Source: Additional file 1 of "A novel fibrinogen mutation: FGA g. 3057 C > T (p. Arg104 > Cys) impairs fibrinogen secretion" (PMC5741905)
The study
The authors describe a heterozygous FGA mutation found in an 11-year-old girl and her father, and test fibrinogen composition, fibrin formation, clot structure and clot breakdown using their blood.

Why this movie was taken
It is the healthy-control recording for comparison with matching movies of the father and the girl. Human plasma without the mutation is placed in a plastic cuvette of a Thrombodynamics Analyser. Coagulation is activated by tissue factor immobilised on a surface; the bulk plasma contains no added tissue factor. The greyscale signal is scattered light, used to follow fibrin clot formation; there is no fluorescent label. Single panel. The methods state imaging every 15 s over 30 min, but the file has 301 frames and no printed clock, so the time per movie frame is unsure. No scale bar.

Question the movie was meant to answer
When and where does scattered light change in control plasma, and how do its extent, speed and brightness develop over time?

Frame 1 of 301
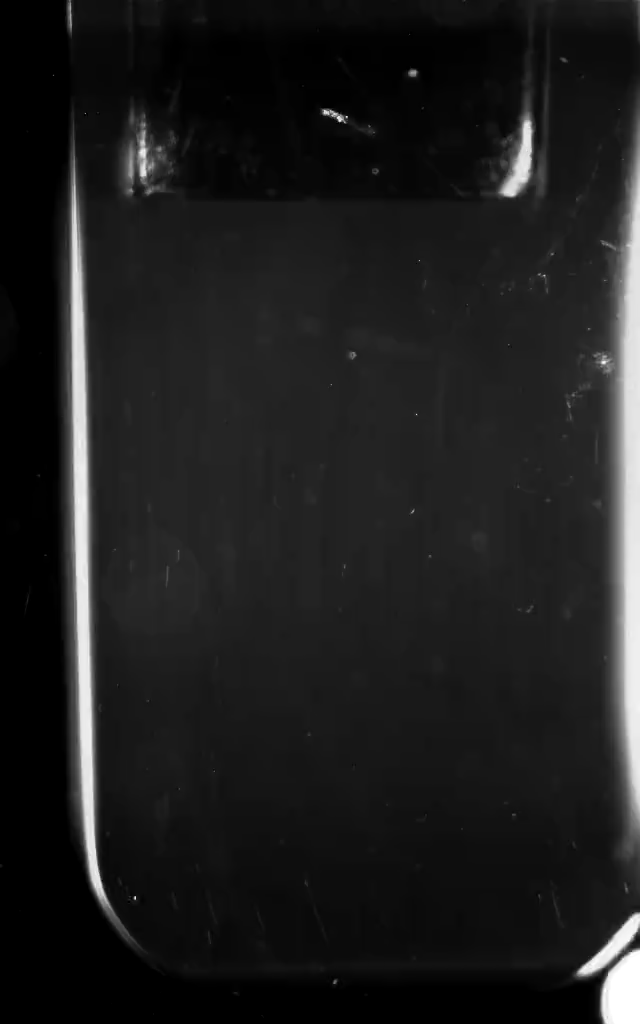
The plasma is still liquid, and its fibrinogen is not yet detectably polymerised. It scatters only a weak, nearly even haze, with no brighter layer along the lower edge of the dark insert, which is presumably where the tissue factor is immobilised. The bright insert corners and cuvette walls are probably glare and should not be read as fibrin.

This is a cell-poor model of coagulation at a damaged vessel wall. Tissue factor on the surface binds factor VIIa and activates factors X and IX. Factor Xa, with Va, then makes thrombin, which cleaves fibrinopeptides from fibrinogen so that the monomers assemble into protofibrils and then fibres. Dissolved fibrinogen scatters little light, whereas fibres scatter strongly, so brightness reports polymerised fibrin and depends on fibre thickness as well as amount.

Because the bulk contains no added tissue factor, a clot should start at the activator. Its spread into the plasma would then depend on diffusing factors such as IXa and on thrombin feedback through factors XI, VIII and V, opposed by antithrombin, TFPI and protein C (the last weakly without endothelial thrombomodulin). The experiment therefore probes lag, front speed and clot density with normal fibrinogen, the baseline for judging the Aα Arg104>Cys plasmas. Clotting away from the insert would suggest contact activation or circulating procoagulant material.

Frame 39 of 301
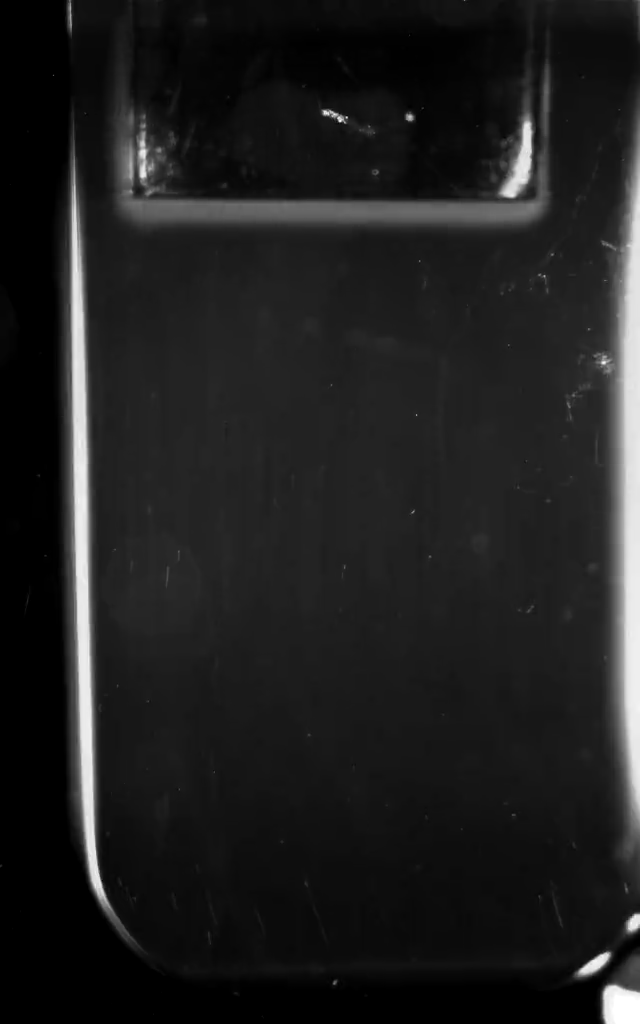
Thrombin has begun converting fibrinogen to fibrin at the insert, confirming that its end carries the active tissue factor. New scattering is first detectable along the end at frame 4, initially stronger toward one side, and forms a continuous layer by frame 7, so the lag is short. The layer brightens most steeply until about frame 20 to 25, then changes less in brightness while its outer edge keeps moving into the plasma. Early brightening probably reflects protofibrils packing laterally into thicker fibres as more monomer joins; later gain is mostly new clot at the front.

The layer is by now nearly even along the insert's end and wraps around its corners and up its sides, which suggests that activator or diffusing factors also reach those faces. Near the surface, factor Xa made by tissue factor–VIIa probably drives thrombin generation directly; how much intrinsic-pathway amplification already contributes cannot be told from scattering.

The soft outer edge fits a gradient of polymerisation. The distant plasma shows no separate clots, so there is no sign of spontaneous activation.

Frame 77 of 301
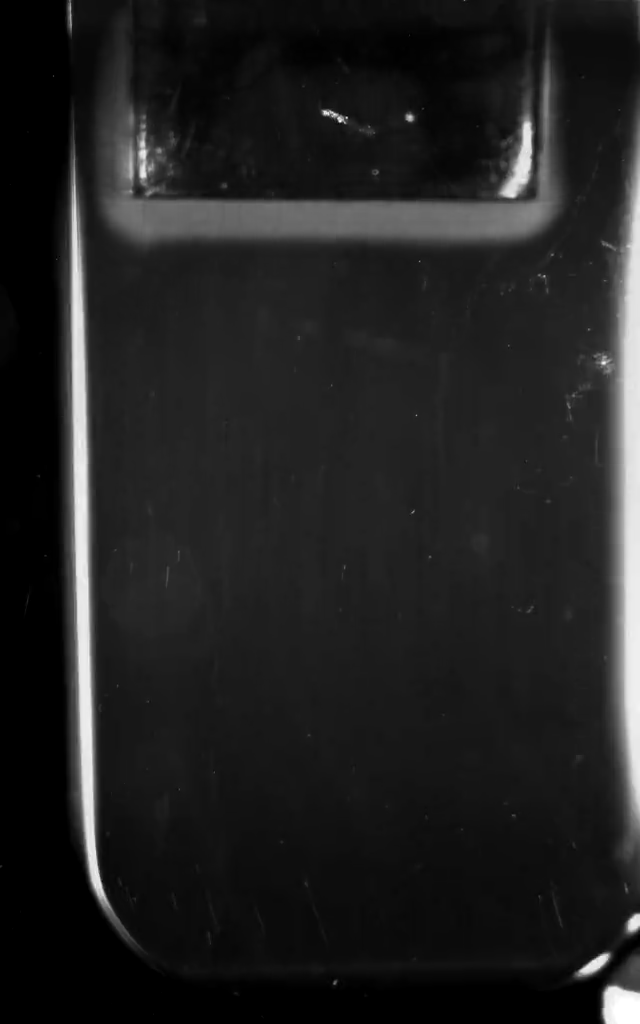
The fibrin clot is now growing mainly by spreading into fresh plasma: its layer below the insert thickens by about 60%, while fibrin already formed brightens only slightly. In the older zone, fibre assembly has therefore probably slowed as local fibrinogen is used up, with new polymerisation concentrated at the front.

That front advances without a pause or jump, about a fifth slower than in the first growth phase. Thrombin must be reaching or forming progressively farther from tissue factor. Known spatial-clotting work assigns this to long-lived IXa diffusing outward and to factor XI activated by thrombin at each new point [PMC12758956], working against antithrombin; scattering alone cannot separate this from thrombin simply diffusing outward.

The front stays smooth and rounds the insert's corners, as expected for diffusible activators. Clot along one side is clearly thicker than along the other, perhaps from uneven activator or viewing geometry. Distant plasma still forms no separate clots, so thrombin generation remains surface-driven.

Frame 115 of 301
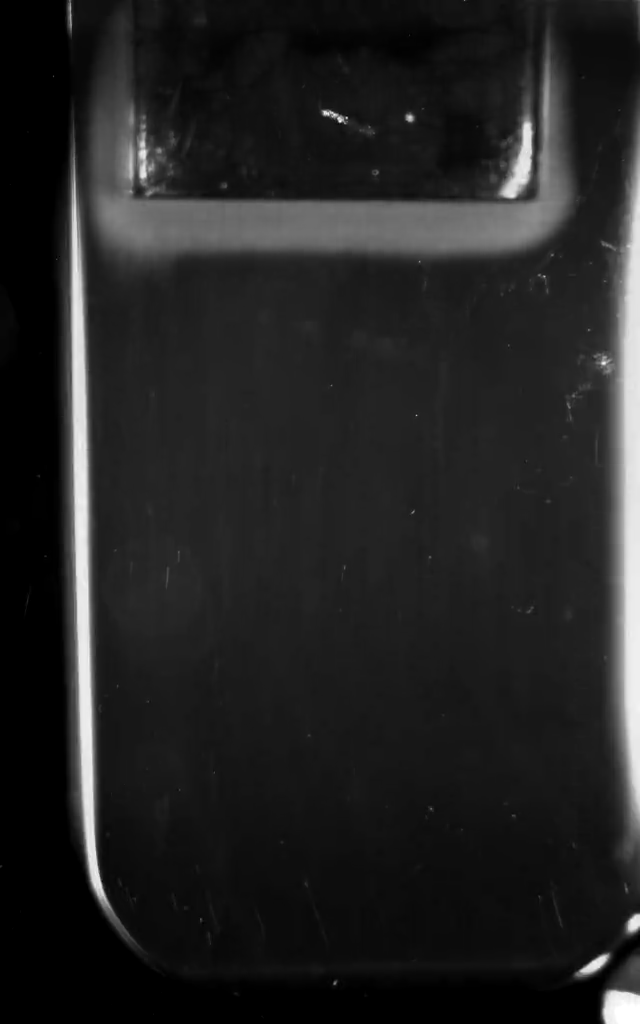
The fibrin clot is still spreading from the tissue factor surface, but more slowly. Its layer below the insert thickens by roughly a quarter to a third, adding less depth than over the previous equal interval. The front keeps creeping outward without stopping, so active thrombin still reaches or forms at the edge. The slowing fits a change from growth fed by factor Xa made at the surface to slower propagation relying on diffusing IXa and feedback through factor XI, with antithrombin removing thrombin and Xa on the way. Diffusion over a longer path could look the same.

The established clot brightens only slightly, so its fibre network is probably near completion.

The front is no longer equally smooth everywhere: beside the thicker side clot, a faint, diffuse bulge now extends below the insert's corner, near the cuvette wall. This may be early fibrin favoured by activator from two faces, wall contact or slight plasma flow, or clot at another depth. The distant plasma remains free of separate clots.

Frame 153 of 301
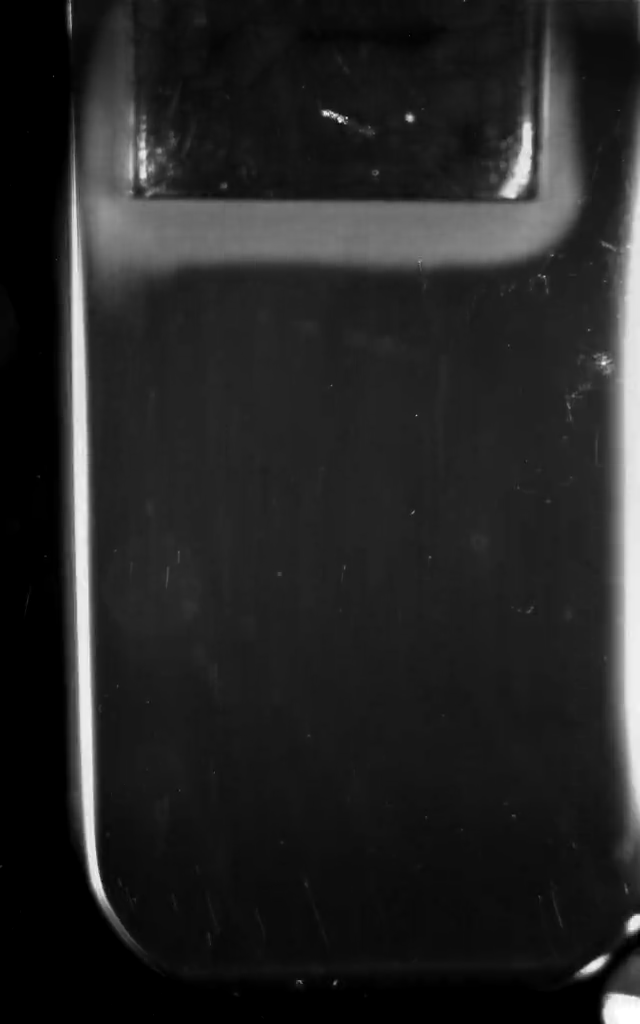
The fibrin clot keeps propagating while slowing gently: the layer below the insert gains a little under a quarter in thickness, at about a tenth less depth per frame than over the previous equal interval. Thrombin is still produced or delivered at the edge, by tenase and factor XI feedback, by diffusion from older clot, or both. A gradually slowing front fits either a longer diffusion path or growing removal of thrombin by antithrombin, so the pace does not choose between them. Older fibrin scarcely brightens, so its network seems almost complete.

The bulge beneath the thicker side clot persists, brightens and lengthens toward the distant plasma, advancing nearly three times as far as the main front, so it is probably real fibrin. Its diffuse, streaked outline and closeness to the cuvette wall fit slight flow carrying activated factors or fibrin, or wall-assisted contact activation; clot at another depth could also blur it.

Faint scattering fragments also appear in plasma well beyond the bulge, from about frame 140, and line up into a broken, oblique trace by the end of the interval. They are not visibly joined to the insert's clot and are probably the first fibrin to form away from the tissue factor surface, although still very weak.

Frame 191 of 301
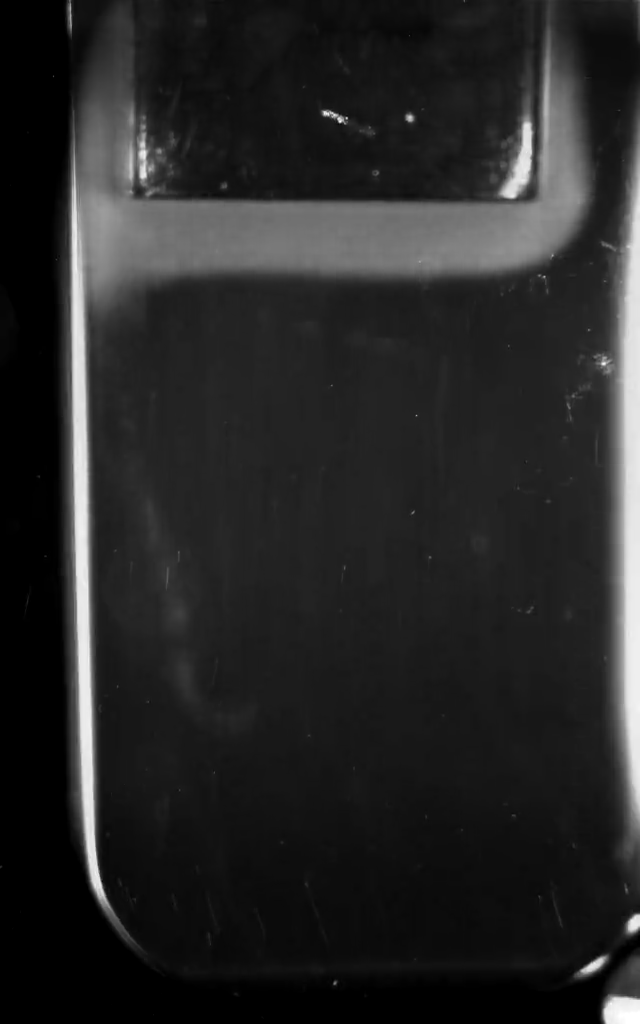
A thin strand of scattering material has developed from the faint fragments in plasma far from the tissue factor, most likely fibrin separate from the insert's main front. Its oblique shaft fills in first, the curved far end appears around frames 153 to 160, and the trace then extends back along the cuvette wall toward the corner bulge. The strand brightens while it moves: its lower part drifts toward the wall and the hook sinks, keeping its general shape. Growth in brightness during drift fits local polymerisation in slowly moving plasma better than passing debris. Slow convection carrying activated factors or fibrin from the side clot could produce it; contact activation at the wall could have started it. One thin strand does not show general spontaneous clotting.

The main fibrin layer thickens by roughly 16%, with the pace down by about another eighth, so propagation continues but is still slowing, as expected if antithrombin gains on thrombin production or diffusion paths lengthen. Older fibrin hardly brightens, consistent with a nearly complete network. The corner bulge still lengthens along the wall more than twice as fast as the main front, so whatever favours clotting there, flow or wall contact, remains active.

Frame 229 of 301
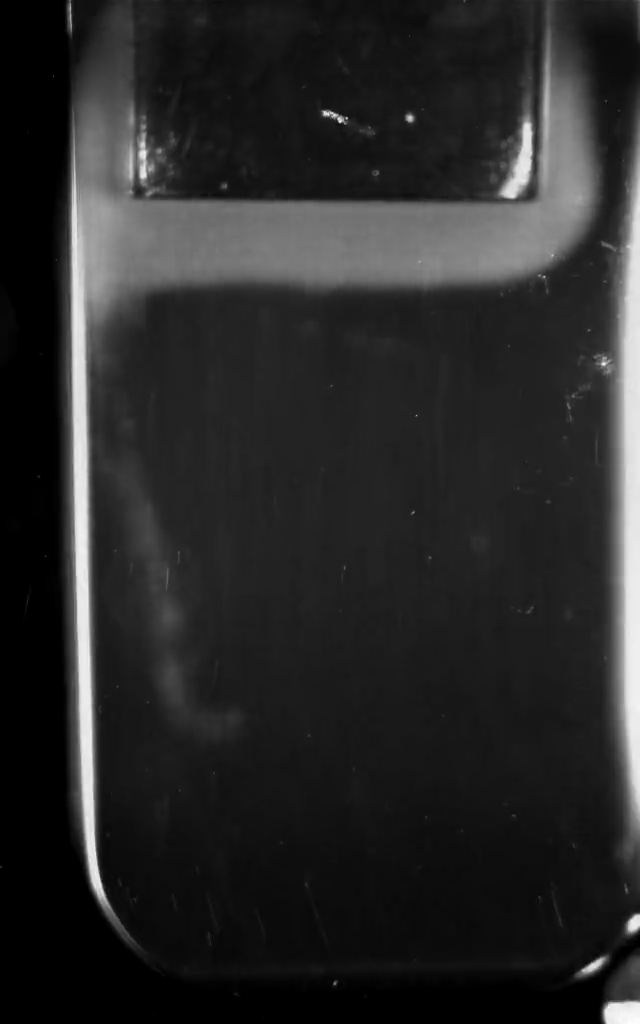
The main clot is still propagating: its layer below the insert thickens by roughly an eighth, adding about as much depth as over the last interval. Thrombin production or delivery at the front therefore still outpaces antithrombin, with little further slowing here. Older fibrin shows almost no brightening, so growth remains new polymerisation at the edge.

The distant strand roughly doubles in brightness and widens moderately, becoming more continuous back toward the corner bulge, so more fibrin is probably assembling within and around it. It continues to drift toward the cuvette wall, more slowly than before, while keeping its hooked shape. This suggests a strand suspended in slowly moving plasma, so wall-fixed contact activation now seems less likely, although activation could have begun at the wall. The slowing drift would fit plasma or strand becoming held by gel, but the movie does not show what restrains it. Fibrin or activated factors carried from the side clot fit better, but their origin is not shown. The strand does not yet launch a dense, sharp front like the insert's, so its local thrombin is probably much lower than at the tissue factor surface.

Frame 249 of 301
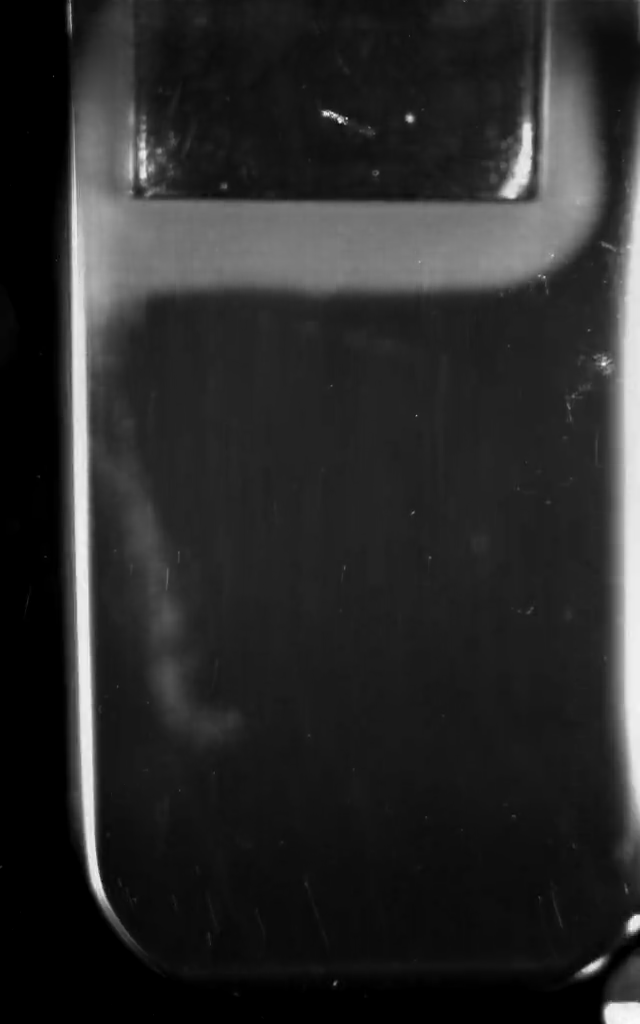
The fibrin clot keeps spreading, a little more slowly. This interval is roughly half as long as the previous ones, and the layer below the insert gains 5 to 6% in thickness, about a tenth less depth per frame than before. Thrombin is still being made, or delivered, at the edge, but the advance is weakening as the front moves away from the tissue factor. The front rounding the insert's corner also advances, while older fibrin does not clearly brighten, as expected of a nearly complete network.

The front has a slight local unevenness near its middle. The very faint patches in the plasma just ahead of it were there before any clot formed and have not changed, so they belong to the cuvette or optics and are not fibrin.

The distant strand keeps its hooked shape and brightens by about another quarter to a third, widening slightly while its drift nearly stops, so fibrin is probably still assembling along it. A second, much fainter spot becomes traceable beyond the hook from about frame 240 and brightens slightly; it may be another small fibrin focus.

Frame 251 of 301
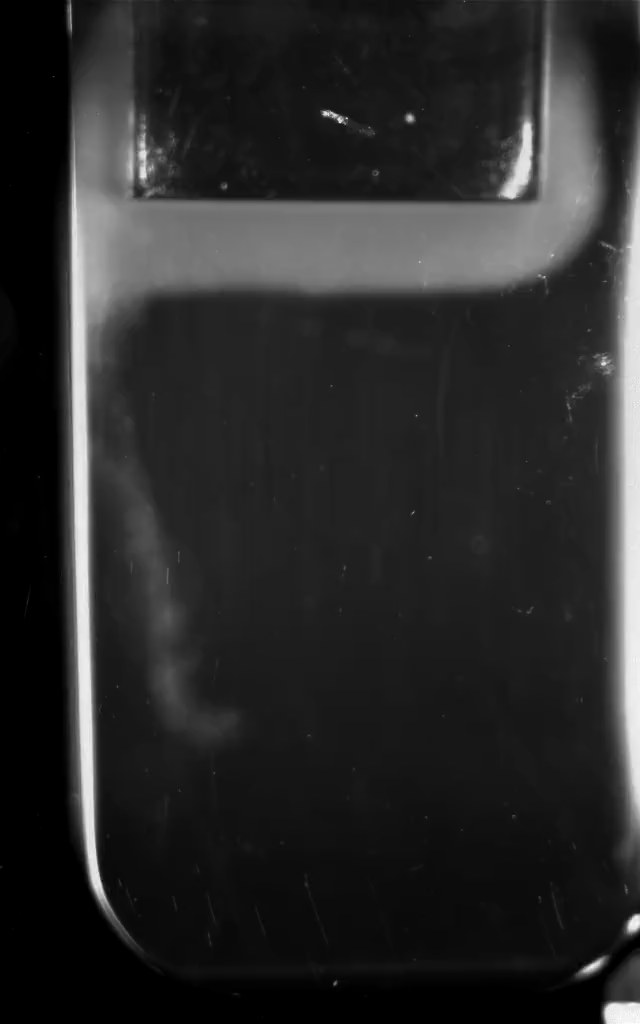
The fibrin clot does not measurably change over these two frames. At its recent pace, the layer below the insert would thicken by less than 1%, too little to separate from the softness of its edge. The apparently still front is therefore no evidence that thrombin production has stopped or that antithrombin has gained the upper hand.

The corner bulge and the clot's interior look differently textured, but this arrives abruptly across the whole image, including the clot-free plasma, so it is probably an encoding refresh rather than fibre remodelling or a burst of polymerisation. The older fibrin keeps essentially the same brightness, with no sign of clot breakdown.

The slight unevenness of the front, the faint patches ahead of it and the hooked distant thread all stay in place. The thread is neither drifting nor spreading detectably on this timescale, which leaves its origin unresolved.

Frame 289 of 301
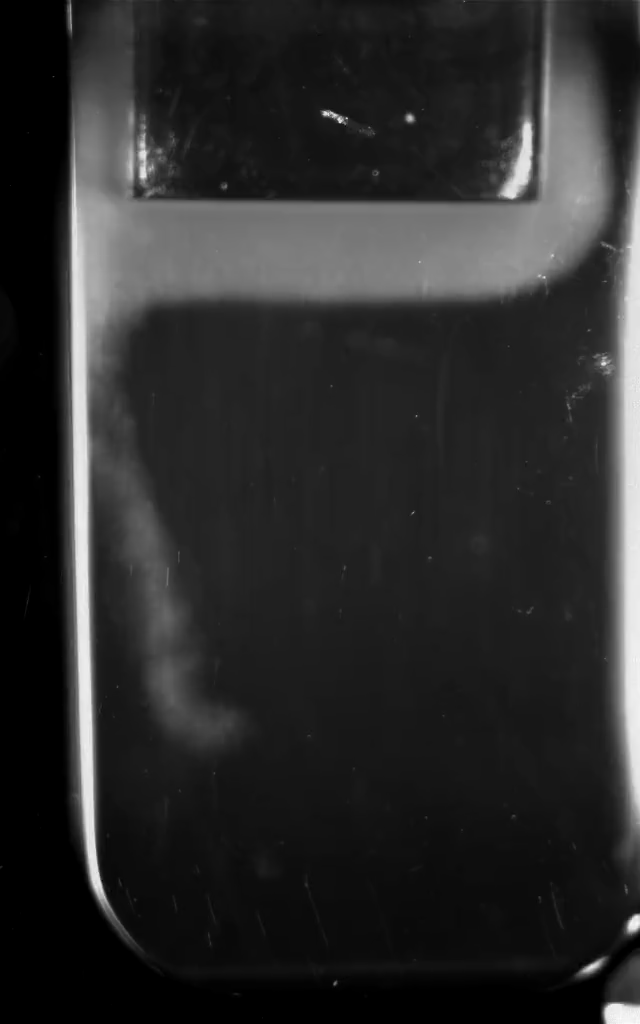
The fibrin clot is still propagating from the tissue factor surface, with no sign of stopping. Its layer below the insert thickens by about 9%, less depth than over earlier intervals of this length and at just over half the pace of frames 39 to 77. The front around the free corner advances too. Thrombin production or delivery near the edge therefore still keeps ahead of antithrombin, but by a shrinking margin; the gentle slowing fits tenase and factor XI feedback with increasing inhibition, or diffusion over a longer path. Older fibrin keeps nearly the same brightness, so neither further fibre assembly nor lysis is evident.

The distant strand broadens, brightens by roughly a third to a half and becomes more continuous with the corner bulge, while its hook stays in place. Fibrin is probably still polymerising around it, and enough thrombin must be present to widen it, although this growth remains weaker and more diffuse than at the main front.

The spot farther into the plasma about doubles in contrast and sinks slowly away from the hook. It is probably a small separate fibrin focus in plasma that is still liquid there, but one tiny focus does not amount to general spontaneous clotting.

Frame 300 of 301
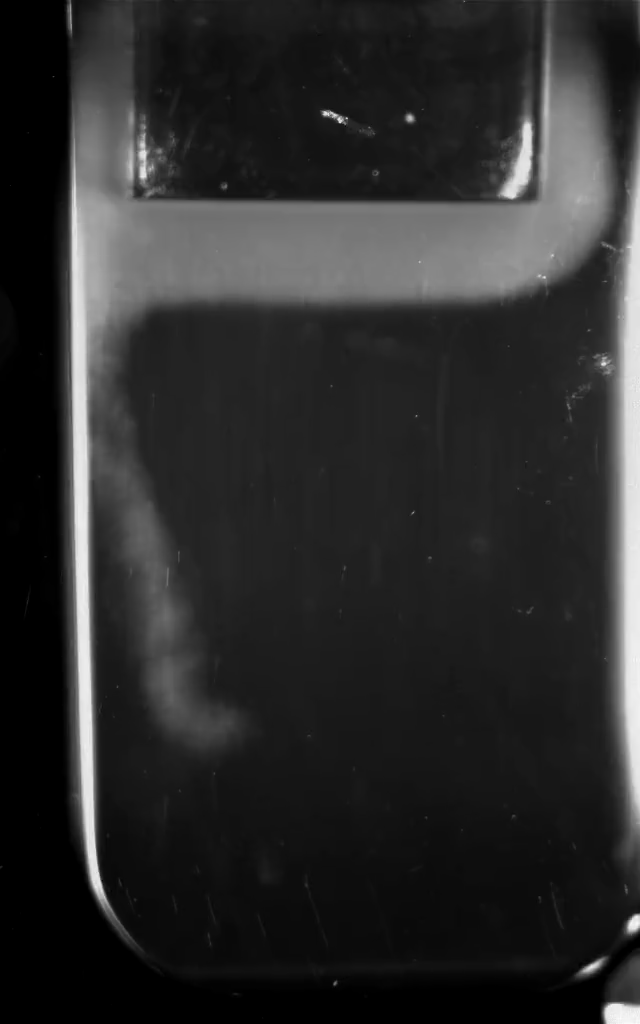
The fibrin clot is still growing as the recording ends. Its layer below the insert gains about 2% in thickness over this short interval, roughly what the recent pace predicts, and the front rounding the free corner creeps outward slightly. Thrombin production or delivery at the edge therefore still outpaces antithrombin, so the final thickness is not a natural endpoint. Older fibrin keeps the same brightness, with no visible further assembly or lysis.

The distant hooked strand stays in place and brightens a little; the faint spot beyond it also brightens slightly and keeps sinking, so it is probably a tiny fibrin focus, though far too small to count as general clotting.

Overall, this control plasma shows a short lag, early brightening at the tissue factor surface, then propagation with only slight changes in clot brightness. Its front slows gradually, to about half its pace of frames 39 to 77, without stopping. Tenase and factor XI feedback probably help sustain it, but the slowing could also come from diffusion over a longer path, and scattering cannot show thrombin directly. The side strand should be left out when measuring front speed.

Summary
Plasma clots here as it would beside an injured vessel wall. Surface-bound tissue factor with VIIa activates X and IX, thrombin forms, and fibrinogen becomes light-scattering fibrin. I give frame numbers because the interval is unconfirmed. Elsewhere the same analyser recorded fibrin growth every 6 s for 30 min [PMC7764115], which would match 301 frames; 15 s would give only about 121.

The plasma was liquid at frame 1. Fibrin was first detectable at the insert at frame 4, formed a continuous layer by 7, and brightened steeply until about 20 to 25, probably as fibres formed and thickened. Growth then came mainly from new fibrin at the front. The layer thickened by about 60% between frames 39 and 77, by a third by 115, and nearly doubled again by 300. Its pace fell gradually, to just over half that of frames 39–77 by the end. Other work attributes sustained spread to diffusing IXa and thrombin-activated factor XI [PMC12758956], here opposed by antithrombin; scattering cannot show these enzymes, and a diffusion-like slowing fits the later curve almost as well. Older fibrin held its brightness, with no visible lysis.

From about frames 100–115 a diffuse bulge grew at one corner near the cuvette wall, and lengthened faster than the main front. Separate fragments appeared in distant plasma from about 140 and became a hooked strand by about 160. It drifted toward the wall, then nearly stopped, while brightening, widening and joining the bulge. A tiny spot beyond it, traceable from about 240, brightened as it sank. Most other plasma stayed unclotted.

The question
The movie answers this largely but not completely. Scattering rises first at the tissue factor surface, between frames 3 and 7, and spreads continuously into the plasma and around the insert's sides. The front is fastest before frame 77 and slows gradually through 115, 153, 191, 251 and 300, with little change in brightness behind it. The clot was still advancing at frame 300, so no final size is shown. From about 140 onward, weak scattering also developed away from the main front, near one wall. Lag in seconds and speed in micrometres per minute need a confirmed frame interval and scale. Scattering alone cannot separate fibrin amount from fibre thickness.

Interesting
1. Fibrin probably forms in a hooked strand whose shaft and far end become visible (frames 140–160) before its link to the corner bulge. It drifts as it brightens, so slow convection carrying activated factors is a good candidate; contact activation at the wall is another, although this assay commonly includes corn trypsin inhibitor to block it [PMC7764115]. In one study spontaneous clots were absent in healthy volunteers [PMC6532853], which makes this control notable. I am fairly sure it is fibrin, but unsure of its origin. Tracer particles, a tissue factor-free insert, and runs with and without corn trypsin inhibitor would help separate these causes.

2. Fibrin behind the front reaches nearly constant scattering while the clot keeps growing. Local fibrinogen may be almost used up, so the network matures early. I am confident of the plateau, less of its cause. Labelled fibrinogen, varied fibrinogen concentration and electron microscopy of fibre thickness would test this.

3. On the insert's free side, the clot stays thinner than below its end, but catches up proportionally: from about half the depth at frame 115 to about two-thirds at 300. After the early deficit, the side front advances almost as fast as the main one. Less activator there may delay the start, while later spread depends less on it; dilution around a convex corner or viewing geometry could contribute. My confidence is moderate to low. Inserts with mapped tissue factor density, plus a fluorogenic thrombin substrate, would distinguish them.

